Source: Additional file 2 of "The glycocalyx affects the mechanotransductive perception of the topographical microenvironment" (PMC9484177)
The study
The authors ask how the glycocalyx, the sugar coat on the cell surface, bears on how neuron-like PC12 cells sense nanoscale surface topography. Cells are kept on flat zirconia or on nanostructured zirconia (ns-Zr15, roughness 15 nm), with their native glycocalyx or after 2 h of digestion with a four-enzyme cocktail.

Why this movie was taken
It is one of the videos used to measure actin flow in lamellipodia. Live cells expressing LifeAct-mCherry, which labels actin filaments, were filmed by confocal microscopy. The frames show computed particle image velocimetry, not raw fluorescence: colour gives local actin flow speed (scale 0-2 µm/min; no colour bar in the frames, presumably blue slow and red fast), arrows give local flow direction, and black is outside the segmented cell area. The flow field is smoothed in space and time. Single panel, 6 s between frames, clock 0 to 108 s, scale bar 5 µm. Neither file nor caption says which surface or glycocalyx condition this is.

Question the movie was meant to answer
How fast and in which direction does actin move in different parts of the cell, and does this change over time?

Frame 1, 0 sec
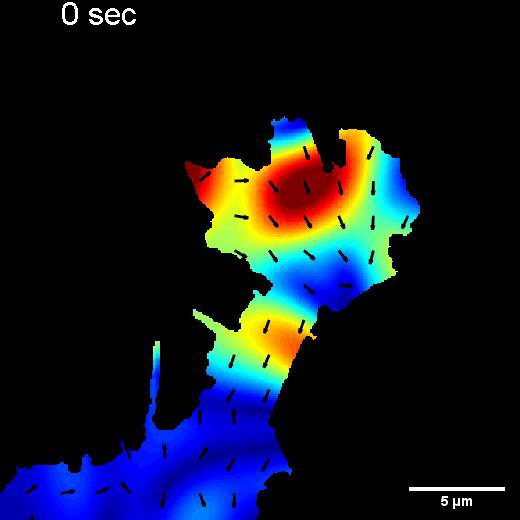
This PC12 cell extends a broad, ragged lamellipodium, joined by a narrow neck to a wider region that is probably the cell body. In lamellipodia generally, actin filaments grow against the leading membrane while that push and myosin II pulling drive the network rearward. Integrin adhesions act as a clutch: when engaged they hold the network to the substrate, slowing flow and passing force to the surface. The experiment asks whether the glycocalyx and nanoscale roughness alter this coupling; this cell's condition is not given.

At the start the lamellipodium already has strong retrograde flow, most arrows pointing inward from the front and sides. Flow peaks behind the front margin, near the top of the scale (about 2 µm/min), while the tip of the forward protrusion and one flank move at only about 0.3-0.4, so speed is not uniform along the edge. Flow drops sharply at the lamellipodium's base, where the network probably compresses, disassembles or is held by adhesions; speed alone cannot separate these. The slowest base actin drifts sideways toward one margin instead of into the neck, so the lamellipodium does not yet visibly feed the neck. The neck has its own patch moving toward the cell body at about 1.5 µm/min, suggesting a separate pulling zone, perhaps actomyosin. Just beyond it, some slow actin already points forward against that stream; deeper in, directions are mixed. Smoothing blurs these boundaries.

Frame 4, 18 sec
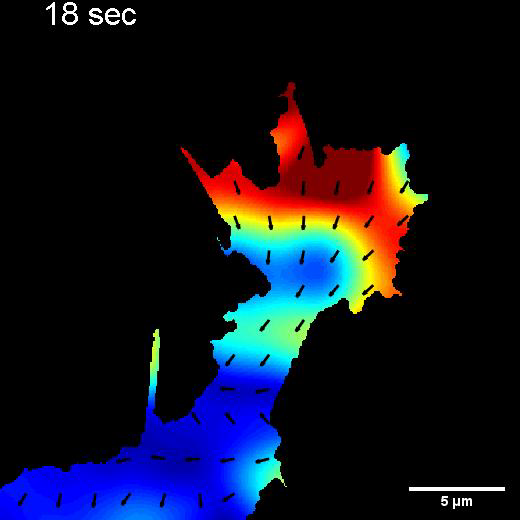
The lamellipodium's retrograde flow spreads from one fast patch into a band along most of its front and down one flank, while flow at the base stays slow. Even the formerly slow forward protrusion reaches high speed by 18 s, though its narrow tip has little room for independent vectors. Flow that ran sideways turns rearward, so the arrows converge on the base and line up with those in the neck. The steep speed drop there implies that actin is still compressing or disassembling.

The neck steadily slows as the front accelerates, which argues against one cell-wide contraction and makes its separate pulling zone look less sustained. More likely the front changes locally, through weaker clutch engagement, stronger myosin pulling or faster assembly; flow alone cannot say which. The protrusion's tip lengthens by nearly 2 µm while neighbouring margin retreats, so assembly probably outpaces rearward flow only in places, if the segmented edge is accurate.

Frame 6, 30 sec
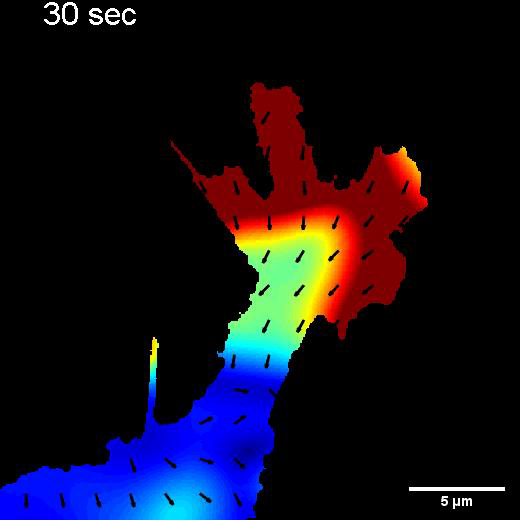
The lamellipodium and neck now flow as one connected rearward stream, because actin at the slow lamellipodium base roughly doubles its speed or more, to about 1-1.3 µm/min. The neck joins late: it slows further to about 0.75 at 24 s, then recovers to about 0.9-1 by 30 s once the base has sped up, most along the side below the fast flank. That order suggests faster flow passing from front to base to neck, so some coupling is likely even though the neck did not rise with the front. The slow cell body, with shifting directions, still argues against whole-cell contraction. Adhesions at the base may be loosening their hold, or myosin may be pulling harder; flow alone cannot decide. Converging arrows and steep slowing, both behind the front and where the neck meets the cell body, suggest compression or disassembly there.

Front and flank flow reaches the scale's ceiling over about a quarter of the mapped area, hiding further acceleration. The forward protrusion broadens, mainly on one side, without its tip advancing, probably by new lateral assembly, while the adjoining margin retreats about 2 µm in 12 s. Flow of 2 µm/min would explain only 0.4 µm of that, and about 10 µm/min would be needed to explain it all, so ruffling, membrane lifting or a segmentation change is likely.

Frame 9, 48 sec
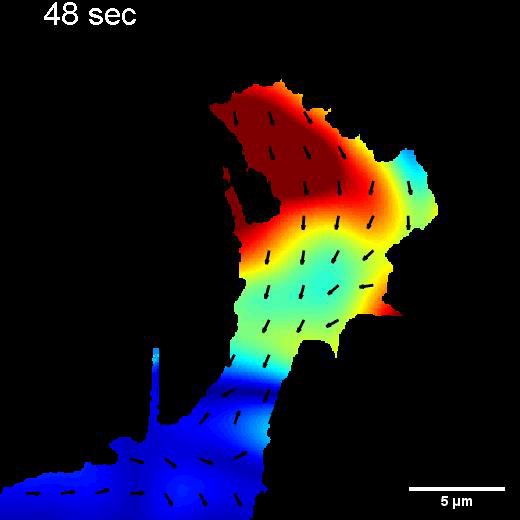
The lamellipodium's fast flow becomes confined to the front. Flank actin stays at the scale's ceiling early on, then slows mostly to 1-1.3 µm/min by 48 s, while the forward protrusion stays near 2 and the neck near 1. This favours local control over a cell-wide drop in myosin pulling. The side lobe slows from about 1.8 to 1 as its edge creeps out about 0.5 µm. Adhesions engaging the clutch could do this, but the lobe's actin also turns from inward toward parallel with its edge, so a change in the direction of pull is possible too. The lower flank slows while retreating, leaving pointed remnants, so weaker assembly is likelier there.

The forward protrusion widens and joins the side lobe into one continuous front. The last gap closes within 6 s, which needs each facing margin to move up to about 0.7 µm, or 7 µm/min. Lamellipodia of sensory growth cones protrude at about 2-6 µm/min (PMC4713067), so fast lateral assembly might nearly manage this, though a ruffle settling or a segmentation change may have helped. On the opposite side, the neighbouring lobe thins to a strand.

Beyond the neck, slow actin now points forward, meeting the rearward stream at a nearly still band. This strengthens the case for convergence there, perhaps an actomyosin contraction zone or a disassembly sink.

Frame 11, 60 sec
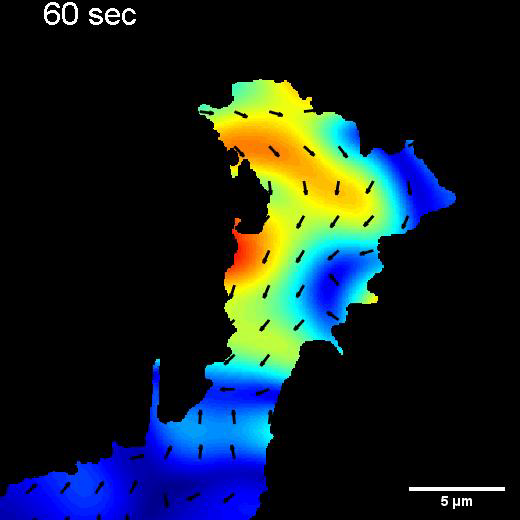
The lamellipodium's front loses its fast flow, falling from the scale's ceiling to about 1.3-1.5 µm/min, while the neck stays near 1.1 and forward flow from the cell-body side strengthens to about 0.6. These mismatched changes again argue against a cell-wide drop in myosin pulling. Front actin also turns sideways toward the side lobe before curving rearward.

That lobe slows to about 0.3 µm/min as its tip advances nearly 1 µm, but its actin is not simply held in place. At 54 s it points outward, toward the advancing tip, at about 0.5-0.7 µm/min, and by 60 s it is almost still and swinging back. The network therefore moved briefly with the edge, and the low speed is at least partly a change of direction, which weakens my case for clutch engagement. The tip's 4-5 µm/min is within the 2-6 reported for growth cone lamellipodia (PMC4713067), so assembly could supply most of the advance. The lower flank retreats around a nearly still patch where directions diverge; smoothing opposing flows could produce that minimum without adhesion.

Below the neck, the opposed streams now meet across its full width. Flow in the slow band points sideways, toward a newly bulging margin, so some converging actin may escape laterally instead of disassembling. The opposite lobe's thin strand has broken or retracted.

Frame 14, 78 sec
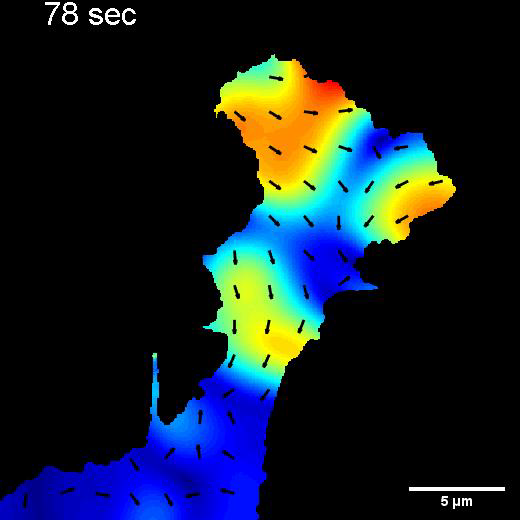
The lamellipodium's single rearward stream breaks into separately moving domains. Front actin keeps moving at about 1.5 µm/min, up to 1.7 near the edge, but mostly sideways, even slightly outward at the margin facing the side lobe, while the junction with that lobe slows to about 0.6. The facing margin advances about 1.6 µm and the front tip about 1.2, while the opposite side of the tip withdraws. New assembly probably extends the edge as the network itself slides toward the lobe, so the protrusion swings as it grows.

In the side lobe, actin now points inward and rises from about 0.3 to 1.3-1.5 µm/min. The tip stops by 66 s, when inward flow has reached only about 0.5, so flow rising on its own cannot explain the stall. Clutch slippage fits the later acceleration, but assembly or membrane spreading probably slowed first. The two streams converge on a slow region, where actin probably compresses or disassembles.

The neck still flows at 1.2-1.4, evidence for a locally sustained pull. Its flank slows while extending over 1 µm, as expected if assembly is no longer cancelled by rearward flow. Forward flow from the cell body peaks near 0.7 at 66 s, then weakens while the neck quickens, so the opposed streams do not rise and fall together. The bulge beside the neck shifts toward the cell body, leaving my lateral-escape suggestion undecided.

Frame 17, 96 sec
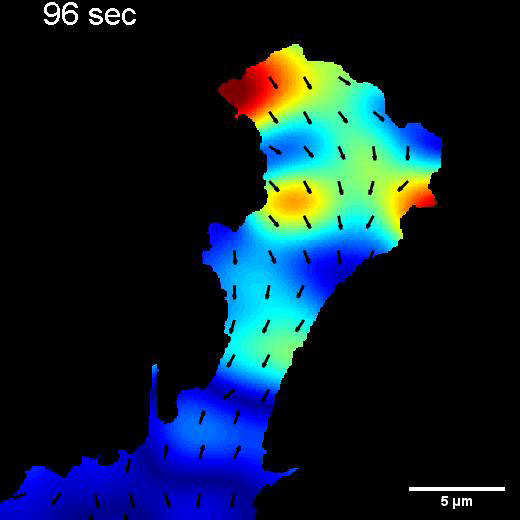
The lamellipodium regains a common rearward stream, but it remains patchy. Front actin turns from sideways to inward, and the slow junction with the side lobe speeds up to about 1 µm/min, so the compression or disassembly zone I inferred there was transient. On the opposite flank, one patch falls from about 1.5 to 0.5 µm/min between faster regions. Its directions stay aligned, arguing against cancelled opposing flows and fitting a local adhesion grip: in other spreading cells, new adhesions slow nearby flow within seconds (PMC2535565). Adhesions are not labelled here.

Side-lobe flow approaches 2 µm/min before the tip retracts about 1 µm, mostly between 84 and 90 s. Flow at that speed carries actin less than 0.2 µm in 6 s, so membrane recoil, edge lifting or a segmentation change must add to it. The protrusion's facing margin advances about 1.3 µm, a rate that assembly could supply. Below the lobe, the ragged notch becomes a smooth arc, probably a tensed edge.

The neck slows to about 0.7-1 µm/min, so its pull weakens. The bulge beside it spreads over 1 µm outward as the opposed streams weaken around 84-90 s. Forward flow from the cell body then resumes, sharpening convergence at the neck. Deeper in, actin diverges across a nearly still band, possibly because separate contractile zones pull it apart.

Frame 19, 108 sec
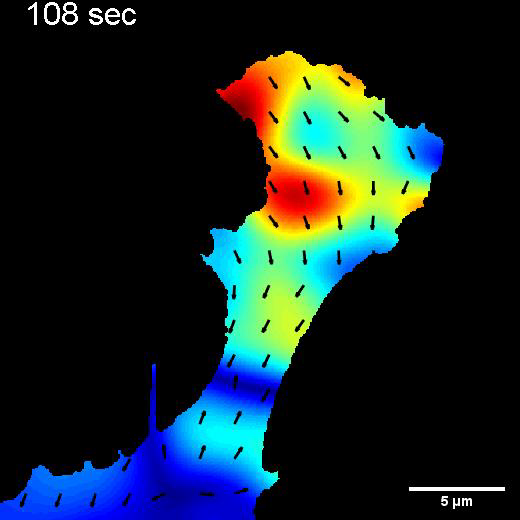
The neck now pulls actin inward from both ends, so the weakening I noted was brief. Forward flow from the cell-body side rises steadily from about 0.5 to 0.75 µm/min, while rearward neck flow stays flat until 102 s and then rises to about 1.2, sharpening the still band between them. The joint rise in the last 6 s could be actomyosin contraction with actin disassembly or compression at the band, but the two streams changed in opposite directions earlier, so one shared motor is not established and myosin is unlabelled. The bulge beside the neck withdraws about 1 µm into a smooth arc within the last 6 s, far faster than the measured flow, so membrane recoil under tension or a segmentation change is likelier than actin transport. Deeper in, actin continues to move apart, with flow away from the neck reaching about 0.4.

In the lamellipodium, the flank patch I called an adhesion grip speeds up at the edge, leaving a weaker minimum farther inward; any grip was short-lived. The neighbouring patch nears 2 µm/min, and the base also quickens. The front and side-lobe tip retreat roughly 0.4-0.6 µm. Rearward flow with assembly paused would give only about 0.2-0.3 µm, so membrane retraction probably adds. Overall, retrograde flow persists throughout, but its speed is retuned locally within tens of seconds.

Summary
This PC12 cell's lamellipodium drives actin inward while its edge keeps remodelling. Known clutch models explain this as assembly at the membrane, myosin pulling and adhesion drag; only flow and outline are seen here. At 0 s fast flow occupies a patch behind the front and another in the neck, separated by a slow base. By 30 s front and flank reach at least 2 µm/min, and the base, then the neck, join them in one rearward stream of about 1 µm/min. By 60 s the front falls to 1.3-1.5, and the side lobe to about 0.3 after its actin has briefly turned outward with the advancing tip. By 78 s the stream has split into domains, with front actin moving sideways and lobe actin inward. By 96 s a common inward stream returns, still patchy. At 108 s neck actin and forward-moving actin from the cell-body side converge strongly on a nearly still band. Because regions change out of step, local control is likelier than a cell-wide change in contraction.

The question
The movie answers this partly. Lamellipodial actin mostly moves inward at about 0.7 to at least 2 µm/min, with slower patches. Neck actin moves toward the cell body, usually at 0.7-1.4. Actin beyond the neck stays slower, mostly below 0.6 with brief peaks near 0.7, and changes direction. Speed clearly changes over tens of seconds: compare 0, 30 and 60 s. Direction changes most between about 54 and 78 s, when front flow turns sideways and side-lobe flow swings outward and back, and is inward again by 96-108 s. Speeds are approximate because the scale is inferred, about a quarter of the mapped area saturates at 30-36 s, and smoothing blurs edges and small patches. The paper's three companion flow movies, also without a stated condition in the material here, show slow interiors and patches of fast inward edge flow that change within tens of seconds too, so patchiness is not special to this cell; its long, wide ceiling episode is. One cell of unknown condition cannot show how glycocalyx or roughness affects flow.

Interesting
1. Opposed actin streams meet below the neck, hinted at 0 s, clear at 60 s, weak around 84-90 s and clear again at 108 s in nearly the same place. This could be an actomyosin contraction zone or disassembly site. Convergence is fairly certain, mechanism not, and the two streams do not always strengthen together. Image myosin II and raw LifeAct there, add blebbistatin, and track actin speckles for turnover.

2. The side lobe advances while its actin slows and turns outward (54-60 s), stalls as the flow turns inward (66 s), then retracts after flow nears 2 µm/min (84-90 s). Simple clutch engagement and slippage would not predict the outward turn, so the network may be sliding with the edge. This is one sequence, and it needs raw images to confirm it. Film paxillin with actin and traction forces, and test whether adhesion changes precede flow changes.

3. The front gains about 3.4 µm in 108 s despite mostly inward flow, in two bursts (0-18 and 60-96 s) around a pause. If assembly alone did this, it would need roughly 3-4 µm/min on average, which is plausible: sensory growth cone lamellipodia protrude at about 2-6 µm/min against about 5 µm/min of retrograde flow, cycling about every 90 s (PMC4713067). Swinging, ruffling or membrane spreading may still contribute, and several 6-s edge retreats are too fast for the measured flow. Use a membrane marker, actin photobleaching and Arp2/3 inhibition.

